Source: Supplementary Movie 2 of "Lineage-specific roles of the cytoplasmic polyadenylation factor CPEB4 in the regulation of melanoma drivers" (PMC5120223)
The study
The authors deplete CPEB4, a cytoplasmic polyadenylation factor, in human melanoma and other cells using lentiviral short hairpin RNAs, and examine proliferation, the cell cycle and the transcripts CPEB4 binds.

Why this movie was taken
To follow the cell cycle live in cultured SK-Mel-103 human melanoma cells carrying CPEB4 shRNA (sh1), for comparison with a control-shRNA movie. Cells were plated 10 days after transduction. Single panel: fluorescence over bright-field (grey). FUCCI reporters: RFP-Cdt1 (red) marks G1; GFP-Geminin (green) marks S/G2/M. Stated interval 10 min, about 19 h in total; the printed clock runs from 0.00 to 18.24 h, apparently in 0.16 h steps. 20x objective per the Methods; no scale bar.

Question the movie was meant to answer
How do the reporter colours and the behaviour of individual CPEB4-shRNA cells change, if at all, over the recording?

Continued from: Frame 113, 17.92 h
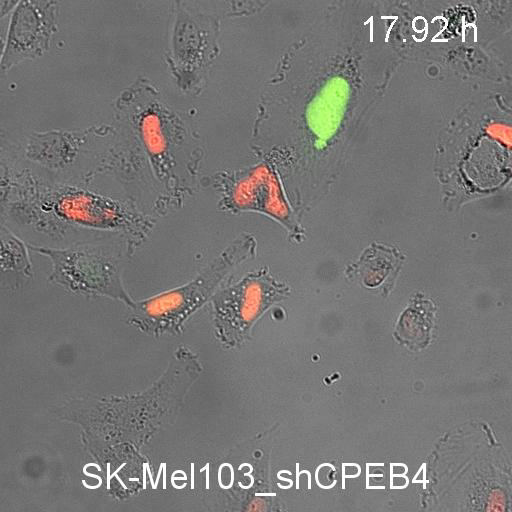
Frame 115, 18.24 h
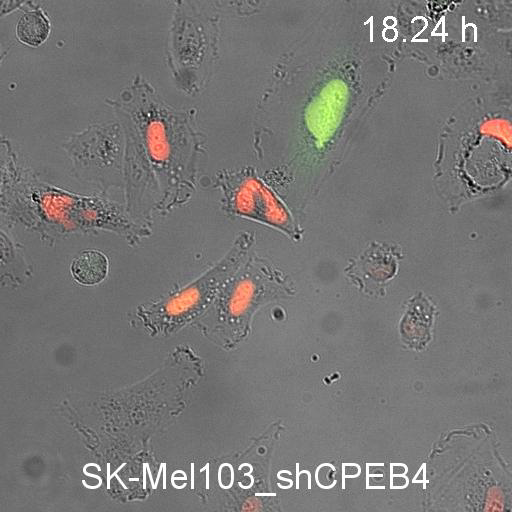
A weakly labelled cell rounds up at the end, probably entering mitosis. The cell left of the pair of oval-nucleus cells, with faint nuclear Geminin, pulls in its arms between 17.92 and 18.08 h and becomes a smooth sphere. Geminin now tints the whole sphere, as expected after nuclear envelope breakdown with APC/C still off. This supports the weak reporter expression suspected at 15.20 h. A reporter-negative cell in the upper left corner also becomes spherical by 18.24 h; mitosis is likely but unproven.

The huge flat cell leaks Geminin again: by 18.08 h its nucleus loses about a quarter of its signal as its cytoplasm brightens, then partly recovers by 18.24 h. The nucleus keeps its outline, so repeated rupture at a weak envelope fits better than mitosis, and the reseal did not hold. In other cells such interphase ruptures come from cytoskeletal compression where the lamina is weak [PMC8657813].

The newest daughters still lack Cdt1. The multilobed and crescent nuclei stay Cdt1-positive, and in the two small oval-nucleus cells Cdt1 has more than doubled since the start without Geminin taking over, as prolonged G1 would give. The recording therefore ends with persistent G1-like cells beside cells that complete the cycle; CPEB4's effect requires the control.

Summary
These melanoma cells carry FUCCI, which reads the cycle through protein destruction: APC/C removes Geminin from late mitosis through G1, and SCF-Skp2 removes Cdt1 once S phase begins. At 0.00 h nearly every labelled nucleus held Cdt1, so the labelled population was mostly G1 or G1-like. For six hours these cells crawled, pulled free of adhesions and recoiled, deforming their nuclei without gaining Geminin. One faintly labelled cell, however, lost its Cdt1 within the first hour and probably divided near 6.5 h. A vesicle-rich cell showed Cdt1–Geminin overlap by 6.72 h, was Geminin-dominated by 8.96 h and had cleared almost all its Cdt1 by about 12 h. It entered mitosis by about 16.16 h, lost Geminin and divided by 17.28 h, and had re-spread by 17.92 h. The huge flat cell began gaining Geminin by about 8 h and was Geminin-dominated by the end, with repeated leakage into its cytoplasm from 16.16 h. Three more cells without visible reporter divided at about 11.84, 12.00 and 13.28 h, and two cells rounded by 18.24 h. Most labelled nuclei stayed Cdt1-positive throughout, and in some the signal roughly doubled.

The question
The movie answers this partly. Individual cells behaved differently: most followed nuclei stayed Cdt1-dominated (compare 0.00, 8.00 and 18.24 h), one went from Cdt1 through overlap and Geminin to division (4.64, 8.00, 14.08 and 17.28 h), and one advanced slowly without dividing (14.08 and 18.24 h). The companion movie, whose frames are labelled shControl although its file carries the CPEB4-shRNA caption, supports a file swap and shows the contrast. There about 11 of 16 labelled nuclei were Geminin-dominated at the start and 18 of 29 at the end; here it was 0 of 13 and 1 of 10. That fits G1 accumulation under this shRNA. The vesicle-rich cell, though, took about as long to go from Geminin half as strong as Cdt1 to near-complete Cdt1 loss (roughly five hours) as a control cell, so the difference may lie in how many cells enter S phase rather than how fast they cross; two cells cannot settle that. The arrest is not complete: about five divisions occurred in one field, four in cells with no visible reporter at the time. One field per condition, a sparser culture here, weak reporters and unknown knockdown in each cell limit the comparison, and 19 h may be shorter than a slow G1.

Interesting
The huge flat cell leaked nuclear Geminin from one pointed end at 16.16 h, recovered within a frame, leaked again from 16.48 to about 17.28 h, recovered, and leaked once more by 18.08 h while its nuclear outline persisted. This could be repeated envelope rupture under cytoskeletal tension; I am fairly confident of leakage, less of its cause. An NLS reporter, cGAS or BAF imaging, lamin staining and myosin inhibition would test it.

One Cdt1-positive cell showed at least three nuclear lobes at 14.08 h. Failed cytokinesis or deep lobing could explain this, perhaps with a tetraploid G1 arrest; confidence is moderate for abnormal nuclei, low for origin. Lamin and membrane labels, DNA content, centrosome counts and longer H2B movies, with p53/p21 staining for arrest, would help.

A round granular body indented the crescent nucleus from about 4.32 h to the end. It could be a vacuole, packed organelles or an engulfed cell. The neighbour that vanished near 0.96 h is a weaker candidate, since a separate reporter-negative cell emerged beside the body by about 4.5 h and later divided. The body's persistence is clear, its identity is not. Mixing differently labelled cells, with LAMP1 and membrane imaging, would distinguish these.

